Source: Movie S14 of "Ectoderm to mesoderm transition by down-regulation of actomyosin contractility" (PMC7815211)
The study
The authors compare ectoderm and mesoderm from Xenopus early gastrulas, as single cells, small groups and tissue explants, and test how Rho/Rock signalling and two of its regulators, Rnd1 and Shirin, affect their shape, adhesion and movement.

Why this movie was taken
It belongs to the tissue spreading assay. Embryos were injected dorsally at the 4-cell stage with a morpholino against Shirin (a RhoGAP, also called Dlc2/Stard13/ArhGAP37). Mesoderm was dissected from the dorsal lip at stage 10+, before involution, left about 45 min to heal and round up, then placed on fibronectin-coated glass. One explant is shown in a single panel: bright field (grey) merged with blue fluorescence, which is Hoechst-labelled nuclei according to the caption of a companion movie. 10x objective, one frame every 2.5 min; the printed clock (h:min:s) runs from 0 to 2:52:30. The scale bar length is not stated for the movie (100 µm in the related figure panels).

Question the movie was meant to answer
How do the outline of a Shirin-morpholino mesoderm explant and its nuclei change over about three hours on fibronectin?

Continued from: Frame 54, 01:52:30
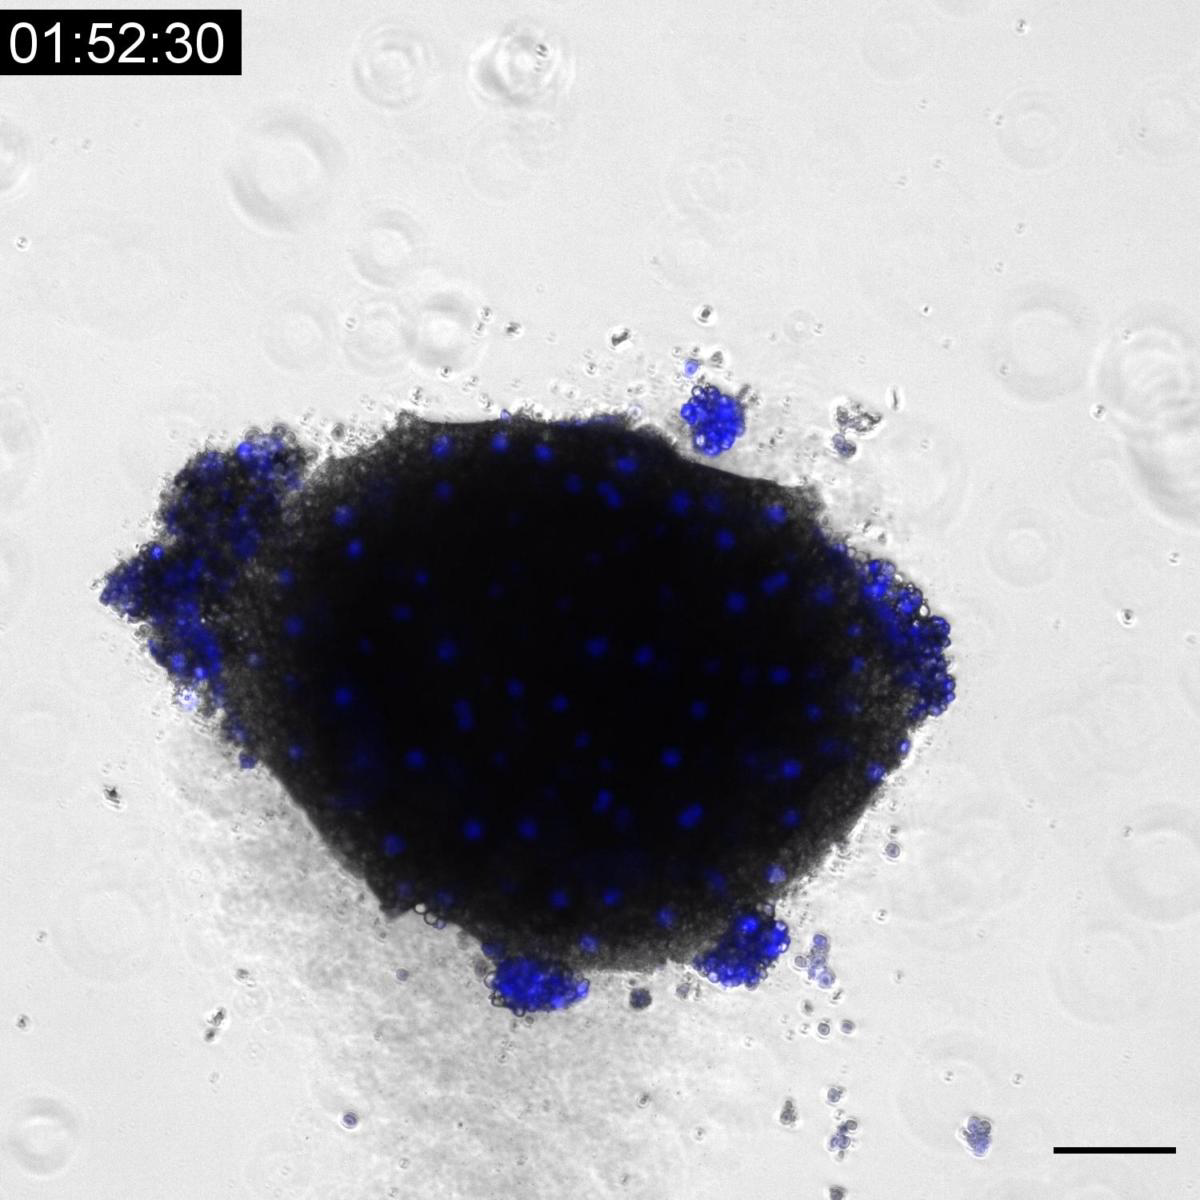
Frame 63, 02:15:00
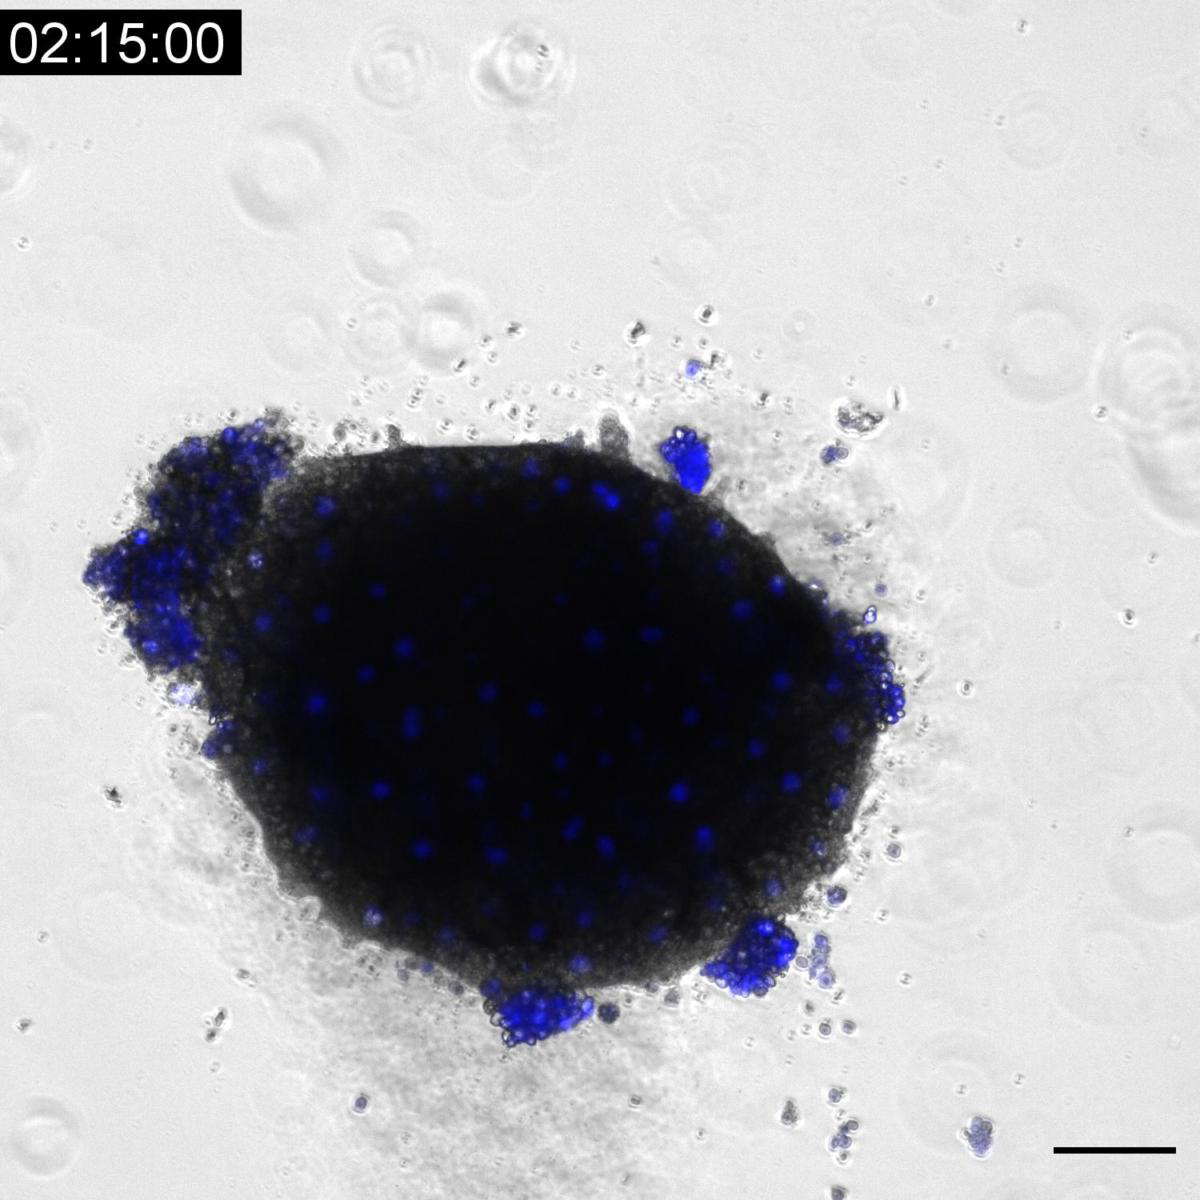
The mesoderm pulls back at one end while spreading across the opposite flank, so it loses and regains area with little net change, and it stays oval. Between 1:55 and 2:00 the end away from the largest cluster recoils abruptly: its thin, granular rim becomes a sharp, nearly straight edge, nearby nuclei jump inward, and a granular cluster is left outside. Fresh haze appears there, so some cells probably tore and released yolk as adhesions failed under actomyosin tension. The margin then re-advances and curves outward, so its cells can still spread.

On the plume flank, the straight edge bulges outward by about a cell diameter and its nuclei follow, while central ones shift less, consistent with renewed flattening onto fibronectin.

After 2:10 the margin opposite the plume straightens and moves inward, leaving small stubs behind, probably cell fragments still anchored to the glass. Repeated recoil is compatible with excess Rho activity, but control mesoderm recoils too, with similar haze and fragments, so ordinary tension, poor adhesion or damaged edge cells could equally cause it.

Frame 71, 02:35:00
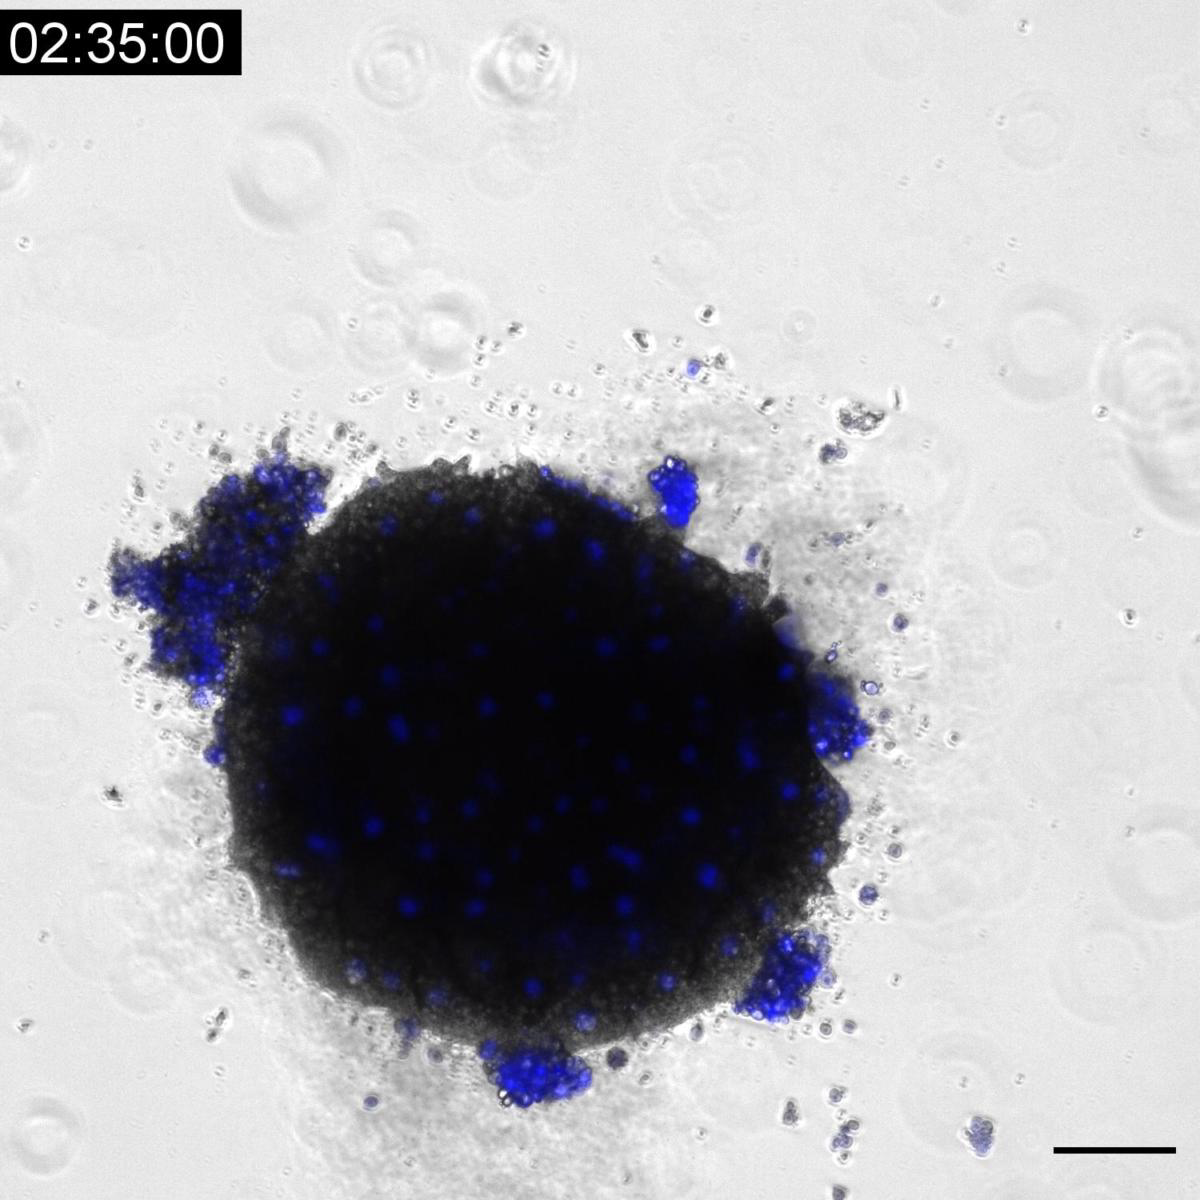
The mesoderm contracts along its long axis by about an eighth while still spreading across it, so the core becomes nearly circular and loses a little area. On the plume flank, the margin and its attached cluster advance by about a cell diameter and nearby nuclei move with them, as expected if cells there keep flattening on fibronectin.

The shortening comes from both ends. The end away from the largest cluster recoils again by 2:20, leaving granular cells and stubs outside a sharp edge. At the other end the core withdraws from the largest cluster, opening a gap by 2:27:30 that largely closes by 2:32:30 as the edge rounds out again. That cluster shifts slightly inward, supporting a tether.

On the flank opposite the plume, the taut edge pulls inward and nuclei behind it follow. A strip of Hoechst-bright material appears along that edge from about 2:20, either newly damaged cells or the granular patches seen there earlier, uncovered as the core recoils. From about 2:25 a ragged, granular margin pushes out beside it, so edge cells can still protrude. Actomyosin tension overcoming local adhesions would explain these cycles; excess Rho activity could strengthen it, but weak attachment remains possible.

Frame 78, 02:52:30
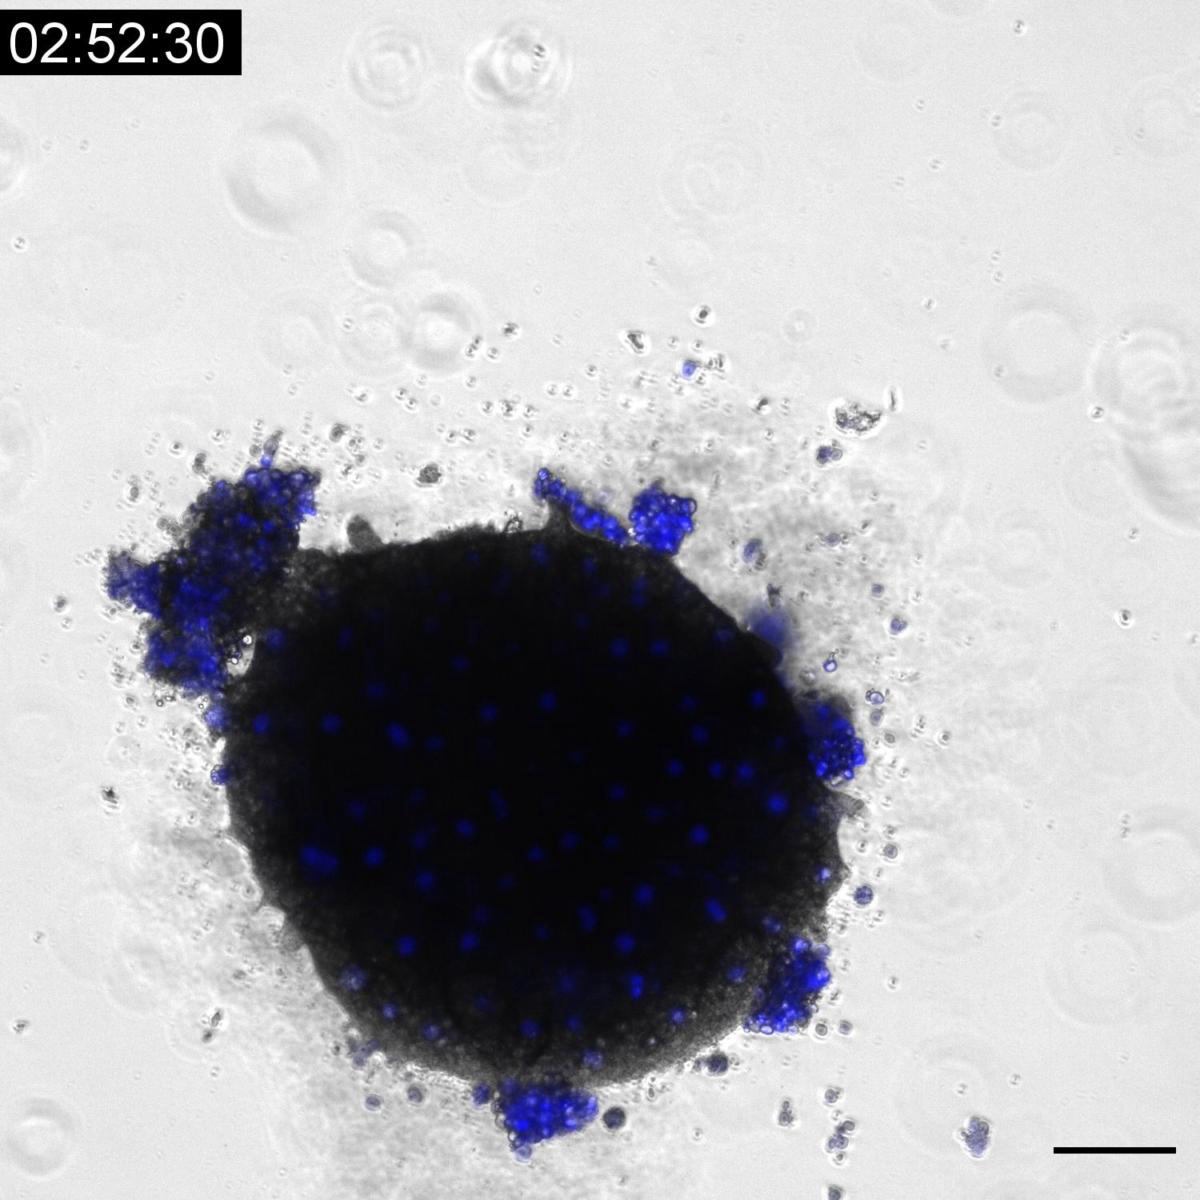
The mesoderm is still cycling between spreading and recoil, and it ends by shifting toward the plume flank rather than enlarging. There, the margin and its cluster advance by nearly a cell diameter. Nearby nuclei move almost as far, those in the middle of the core about half as far, and those nearer the opposite flank hardly at all, so the underside is probably still stretching over fibronectin.

Elsewhere, tension wins in bursts. Between the plume and the largest cluster, the edge recoils by 2:37:30, then partly re-advances. On the opposite flank, one stretch snaps straight by 2:45. The core nevertheless gains slightly under a tenth in area until 2:50, when a gap reopens beside the largest cluster. A broader margin opposite the plume then pulls in by about a cell diameter within one frame, undoing most of that gain and leaving stubs and the Hoechst-bright strip outside. The strip's outer tip has stayed in place as the edge came and went, so it is probably fixed to the glass. The neighbouring small cluster moves inward and rounds up, so it is probably still tethered.

Overall, this knockdown mesoderm can flatten and disperse its nuclei, but repeatedly loses its edges. Excess Rho-driven contractility could contribute, but control mesoderm loses its edges in the same abrupt way, so tension normal for this tissue, weak adhesion or damage may be enough.

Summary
Spreading mesoderm pits integrin adhesion and protrusion on fibronectin against actomyosin tension and cell-cell cohesion. Shirin, as a RhoGAP, should restrain Rho-driven tension; its mammalian relative DLC2 has GAP activity on RhoA in vitro (PMC2496915). The knockdown explant starts rounded and lobed. By 0:45 it has separated into a compact, cohesive core and granular, Hoechst-bright clusters, while a plume suggests that some cells have lysed. From then until about 1:45 the core flattens: its lobes merge, the rim thins until yolk shows through, and nuclei move apart, farthest near the advancing edges. From about 1:27, flattened margins recoil in bursts into taut, straight or inward-curved edges, notably at 1:27–1:30, 1:45–1:47, 1:55–2:00, 2:15–2:27 and after 2:50, and some regrow. Recoil then offsets advance, so the core changes shape and position more than area. By 2:52 it is rounder and displaced toward the plume flank. Adhesion therefore spreads this tissue, while tension probably limits it. The study's control mesoderm explant recoils just as abruptly, losing 10–13% of its area in single frames against at most about 7% here, so edge recoil cannot be credited to Shirin loss.

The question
The movie answers the descriptive question clearly for one explant, but not the effect of Shirin. The outline goes from lobed (0:00) to a compact core with loose clusters (0:45), then a larger oval (1:30, 2:15) and a rounder, displaced disc (2:52). The core nearly doubles in area from 0:45 to 1:45, then fluctuates and ends slightly below its peak. The gain over the initial explant is smaller, roughly 40–50%, because the early outline included cells later shed. Hoechst-labelled nuclei spread with the core and more become visible, but its deep centre stays opaque, so nuclei there may be missed. In the companion control movie the mesoderm starts smaller, sheds fewer clusters, roughly doubles its initial area at its peak and forms a broader thin rim. That would fit weaker spreading after knockdown, but one explant of each, of different starting size and damage, cannot establish it, and there is no rescue explant.

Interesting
1. The core shifts toward the plume flank by roughly one and a half scale bars between 0:45 and 2:52, advancing there while the opposite flank recoils. The control explant also drifts by more than one scale bar, away from its own recoiling flank, so one-sided recoil may be enough to displace such tissue. Tissue polarity, unequal damage or medium flow could choose the side. The shift is clear; its cause is uncertain. Explants of known embryonic orientation could be rotated relative to any flow.

2. Recoiling edges leave stubs on the glass (2:15, 2:52), so some breaks may occur within cells or between them rather than at the fibronectin bond. Fragments and haze also appear beside the control's recoiling edge, so this is probably a feature of mesoderm pulling on fibronectin. I am moderately confident. Imaging membrane, myosin and focal adhesions at high magnification, with and without Rock inhibitor, would test this.

3. Hoechst-bright clusters stay compact at the margin and mostly move with it. They may be dying cells excluded by the core but still tethered, or healthy cells that lost adhesion. The association is clear; their viability is unknown. Cell-death and cadherin markers, compared among control, knockdown and rescued explants, would distinguish these and reveal morpholino toxicity.

